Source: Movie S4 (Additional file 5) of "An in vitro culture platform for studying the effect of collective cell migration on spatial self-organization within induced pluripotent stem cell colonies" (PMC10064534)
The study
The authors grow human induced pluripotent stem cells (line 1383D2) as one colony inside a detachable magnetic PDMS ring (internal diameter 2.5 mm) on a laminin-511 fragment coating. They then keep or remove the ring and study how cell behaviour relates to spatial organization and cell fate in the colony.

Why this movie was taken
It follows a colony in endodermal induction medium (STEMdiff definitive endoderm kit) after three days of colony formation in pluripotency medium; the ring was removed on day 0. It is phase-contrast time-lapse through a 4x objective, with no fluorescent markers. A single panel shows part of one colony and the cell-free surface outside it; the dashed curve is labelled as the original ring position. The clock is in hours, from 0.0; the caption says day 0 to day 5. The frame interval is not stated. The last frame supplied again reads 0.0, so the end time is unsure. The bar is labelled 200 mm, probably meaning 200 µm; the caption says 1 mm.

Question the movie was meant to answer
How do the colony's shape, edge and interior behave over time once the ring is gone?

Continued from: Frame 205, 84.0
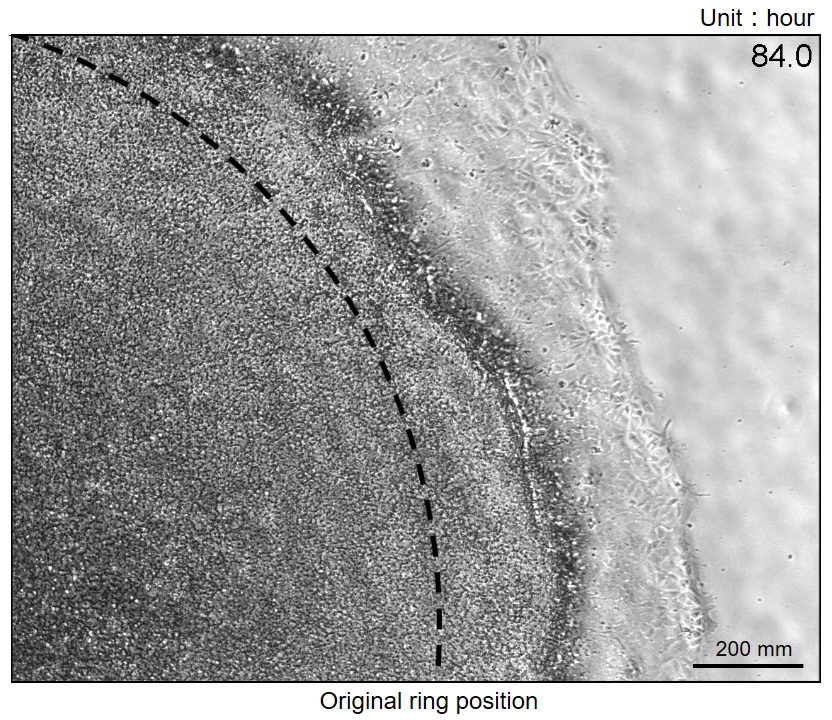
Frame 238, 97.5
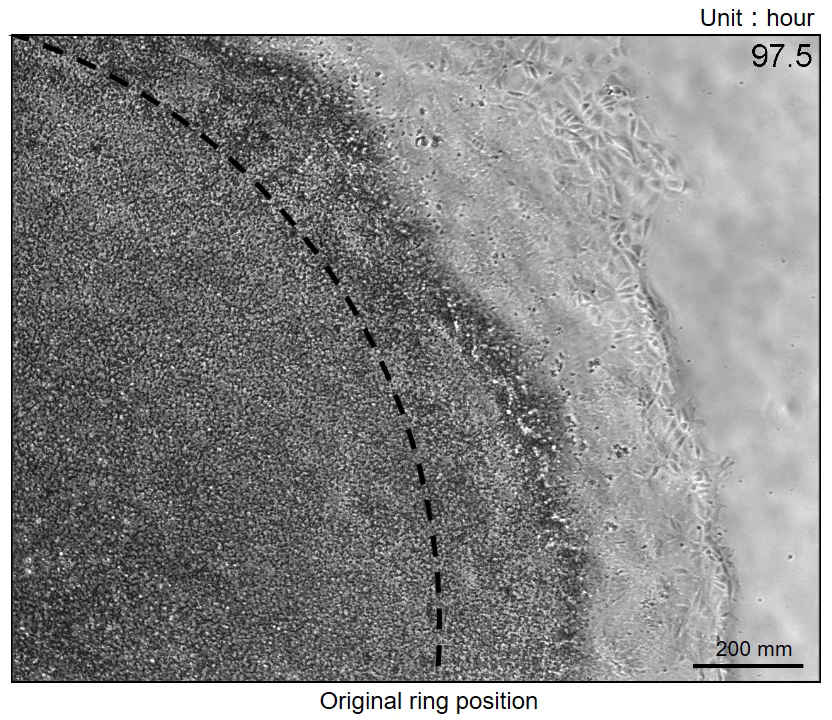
The leading rim is again advancing unevenly, while the packed sheet behind its ridge almost holds its place and its fold breaks up. Ahead of the second lobe, spindly cells push out a pointed group from about 88 to 90 h. By 97.5 h it has gained roughly 125–140 µm, against 45–70 µm elsewhere, if the bar is 200 µm. Cells in this group look large and separated by gaps, so contacts are probably weaker there, whereas the neighbouring margin stays smooth and concave, suggesting retained cohesion and tension. The earlier slowing was therefore not a limit on all edge cells.

The ridge's notch fills in by about 88 h, the one place where its edge moves out, by about 25 µm; elsewhere it stays within about 15 µm. Its long bright streak forks at about 86 h and then breaks into patches, which fits a fold or curled lip flattening. The paler belt behind it takes on the interior's dense grain, probably through crowding or thickening. Faint streaks in the smooth intermediate zone support a thin, stretched layer; the dark bodies persisting there are probably dead cells.

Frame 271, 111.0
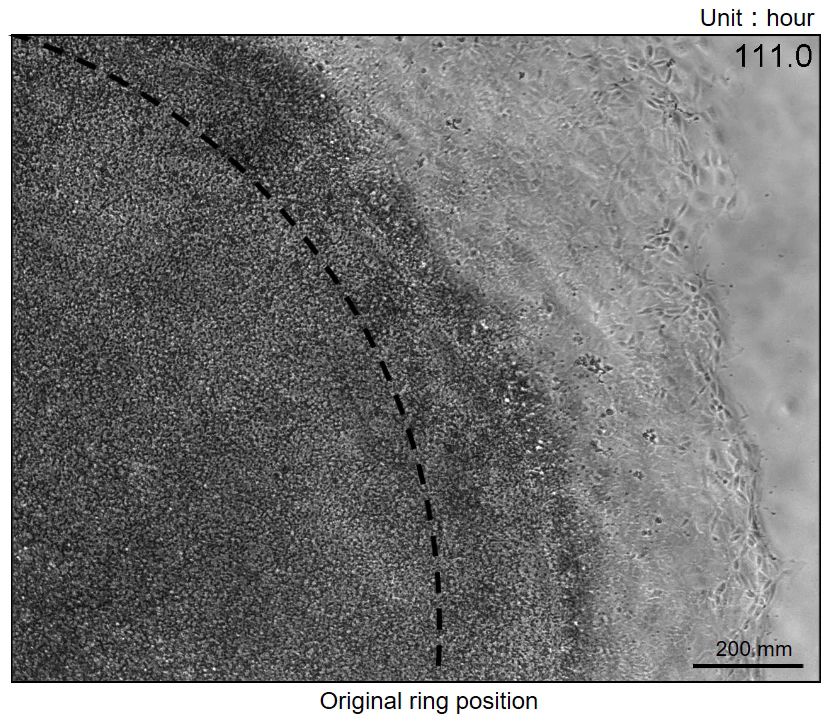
The leading rim now advances at a similar pace everywhere, so the pointed group stops pulling ahead, while the packed sheet almost holds its place. The bay beside that group gains roughly 85–105 µm, against about 80–90 µm at the group's tip and 80–90 µm along the lower rim, if the bar is 200 µm; a clear notch still separates the group from its neighbours. Any tension in the bay's smooth margin therefore did not stop it, perhaps because lateral neighbours and its own edge cells pulled together. Its outline stays mostly continuous, with elongated cells lying along it, but fine processes roughen it by 108–111 h.

The ridge loses definition rather than advancing: its bright streak fades, the belt behind darkens to match it, and fine grain appears just outside, especially along the lower rim. Crowding probably spreads behind the ridge while some cells flatten or move beyond it; multilayering is possible.

In the intermediate layer, scattered dark bodies gather into larger clumps, supporting loosely attached dead cells. Fate remains unreadable without markers.

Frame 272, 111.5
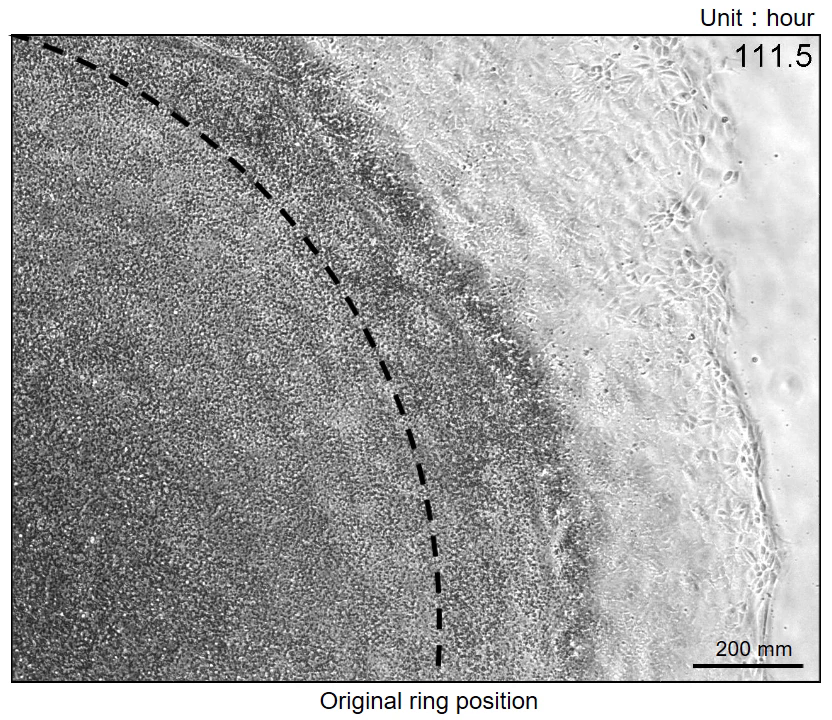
The colony sheds loose material for a fourth time, while the attached sheet keeps its architecture. The dark clumps on the intermediate layer are almost gone within half an hour and the background changes abruptly, so a medium exchange probably washed off dead cells. The rim's cell clusters and the interior are displaced together by about 40 µm, if the bar is 200 µm, which fits repositioning of the dish, so I read no migration.

Allowing for that shift, the rim stays where it was and shows no general recoil. In the bay beside the pointed group, cells that carried spiky outward processes at 111.0 h now look plumper and more polygonal, behind a thin, smooth-edged veil. Refocusing may account for much of this, although brief retraction of the finest processes is possible. Their close, bright-bordered packing suggests that contacts persist, so the vanguard is not fully mesenchymal. In the pointed group, two oval bodies that already lay side by side under a broad, flat lamella are now closer and darker with less lamella around them, so local contraction is likelier than a division in this half hour.

The ridge keeps nearly all its bright cells, though they look dimmer, which fits firm attachment.

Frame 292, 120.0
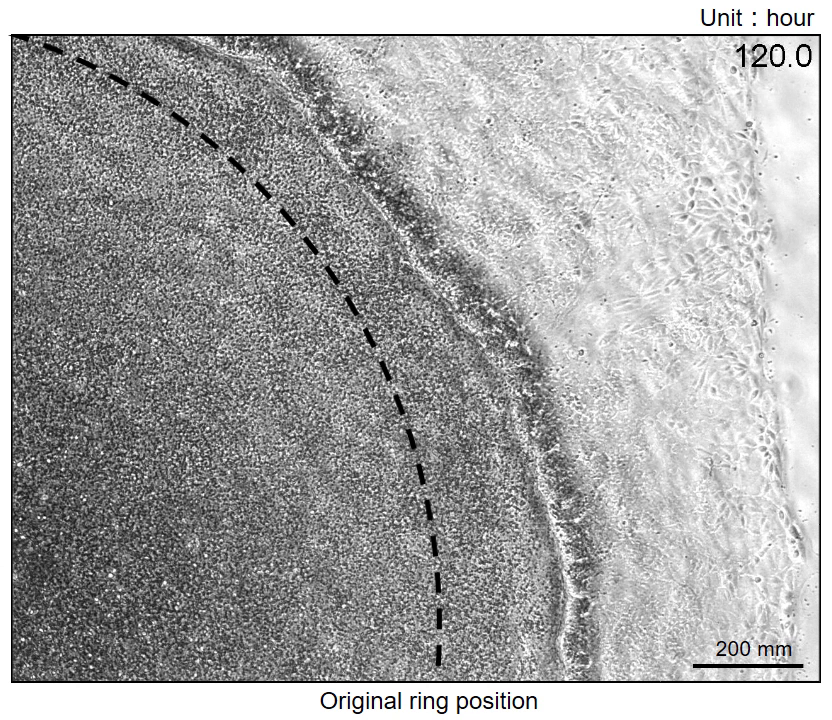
The packed sheet forms a crease behind its edge while the outer cells keep migrating, so the two populations separate more clearly. Faint bright lines lie within the broad, diffuse ridge from the start of the interval, and from about 113 h they join into a nearly continuous crease behind a narrower dark band studded with bright cells. The band's outer edge steepens but does not withdraw: it stays within about 15 µm nearly everywhere, if the bar is 200 µm. The narrowing therefore comes from the crease forming inside it, not from the sheet pulling back. A fold or buckle, or a step in thickness where a thicker sheet meets its rim, would fit, and actomyosin tension is one possible cause. Refocusing and fresh medium preceded it, but the crease keeps sharpening for hours. The flattening I inferred at 97.5–111 h was therefore temporary.

The leading rim straightens: the notch between the pointed group and its neighbours gains roughly 125 µm and closes, against about 40–50 µm along the lower rim. Elongated cells again crowd the rim, which suggests active filling of the notch by neighbours on both sides. The thin intermediate layer still spans the widening gap, with no visible tear.

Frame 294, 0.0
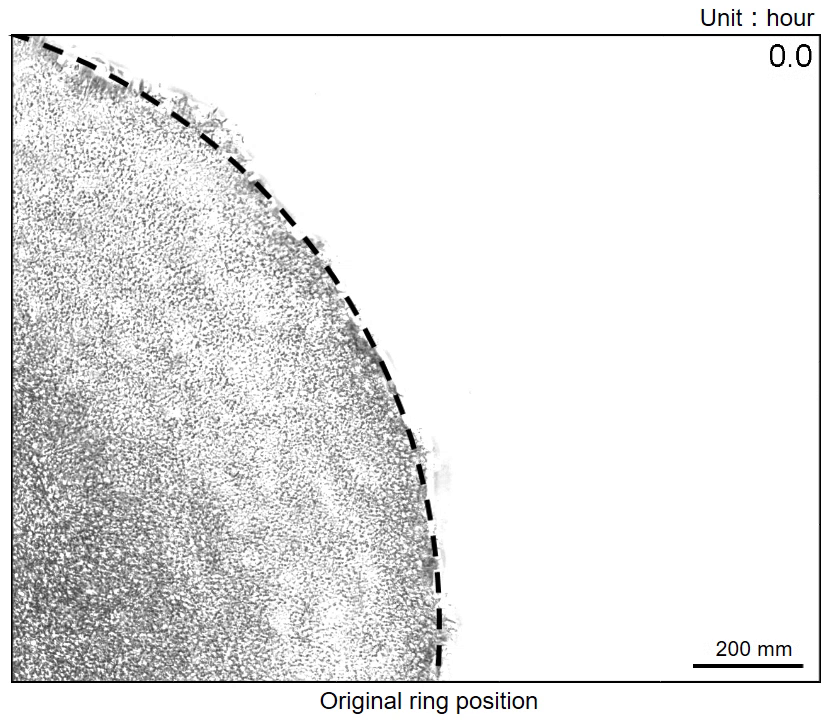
The colony did not revert: the clock returns to 0.0 and the colony has its first-frame outline and fringes, so the movie has restarted and this adds no time point. It does give a direct before-and-after comparison. The ring line's curvature implies a radius of about 1.1–1.2 mm with a 200 µm bar, close to the 1.25 mm ring, which supports that scale.

Over 120 h the leading rim therefore moved roughly 650 µm along the lower edge, averaging 5–6 µm/h, and at least 750 µm ahead of the second lobe. The dense sheet's edge moved only about 250–280 µm along the lower edge and about 210 µm behind that lobe, so the sites that led the outgrowth did not carry the packed tissue with them. The confined sheet thus became two populations: cohesive, packed tissue that filled across the old ring line without leaving a boundary there, and thin, motile outgrowth. Proliferation and spreading probably supplied both, with adhesion and contractility restraining the packed part. An EMT-like change at the edge fits endoderm induction, but free space alone could favour spreading. EMT extent can also vary between cells taking the same fate (PMC13120680), so shape would not reveal fate. Exposure differs too much to compare interior cell density, and fate remains unmeasured.

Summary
A cohesive iPS-cell sheet, packed inside a ring, gains a free edge just as endoderm induction begins. Protrusion and integrin grip on laminin probably pull the rim outward, while cadherin junctions and contractility hold neighbours together. By 15 h the rim advanced as a coherent front; by 21 h it formed lobes separated by smooth, probably tensioned arcs. Between about 28 and 38 h those arcs broke up and irregular, spindly cells took over the edge. From about 48 h at the second lobe, and 55–58 h along the lower rim, the colony split in two: a thin migratory layer moved ahead, while the packed sheet stalled at a ridge. By 84 h a flattened layer lay between ridge and rim. The rim slowed to 3–5 µm/h at 69.5–84 h, then advanced unevenly, with a pointed group ahead of the second lobe, and straightened by 120 h as the ridge, after blurring, creased again. The rim travelled roughly 650 µm along the lower edge and at least 750 µm ahead of the second lobe; the packed edge moved about 210–280 µm, if the bar is 200 µm. The final 0.0 frame is a restart.

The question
The movie answers this partly. Shape and edge are clear: the ring-imposed arc (0.0 h) becomes an irregular, loosening front (34.5 h), then a packed sheet with a separate outgrowth (63 h) that widens (97.5 h), and the dense edge creases by 120 h. The outgrowth stays largely connected, without mass dispersal. The interior is less clear: it remains continuous and its dense texture extends past the ring line, but contrast changes prevent comparison of density or thickness, and individual cells cannot be tracked. A companion fixed colony grown without the ring, stained for F-actin and pMLC, is tall at its centre, slopes down at the ring position and is flat with larger cells at its periphery, which supports reading the pale and flat zones as thinner tissue. The view covers one sector of one colony, with no ring-retained or pluripotency-medium control, so it cannot separate release from induction. Fate and EMT remain unmeasured.

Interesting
1. The packed edge moved 40 µm or less between 63 and 120 h, while rim cells advanced a further 280–420 µm. Cells there may differ in adhesion, contractility or fate. The split is certain, its cause is not. Staining for E- and N-cadherin, SOX17, OCT4 and phospho-myosin at 48 and 72 h, plus brief ROCK inhibition, would test this.

2. Bright rounded bodies rose more than twofold just inside the former wall between 21.5 and 25 h, were about twice as dense behind the two lobes as along the lower rim by 34.5 h, and fell by two thirds at a probable medium exchange (47.5 h). Death or extrusion may be concentrated where crowding was recently relieved, or loosened cells may settle there. I am fairly confident they were weakly attached, less so that they were dead. A live caspase reporter with a nuclear label, and viability assays on the removed medium, would distinguish death from division.

3. The dense edge creased from about 113 h to 120 h although its outer boundary stayed within about 15 µm nearly everywhere. This suggests a local fold or a step in thickness rather than withdrawal of the whole sheet, with moderate confidence because focus also changed; a similar bright line had marked the ridge from about 69 to 90 h. Confocal sections and laser cuts across the ridge would reveal thickness and tension.

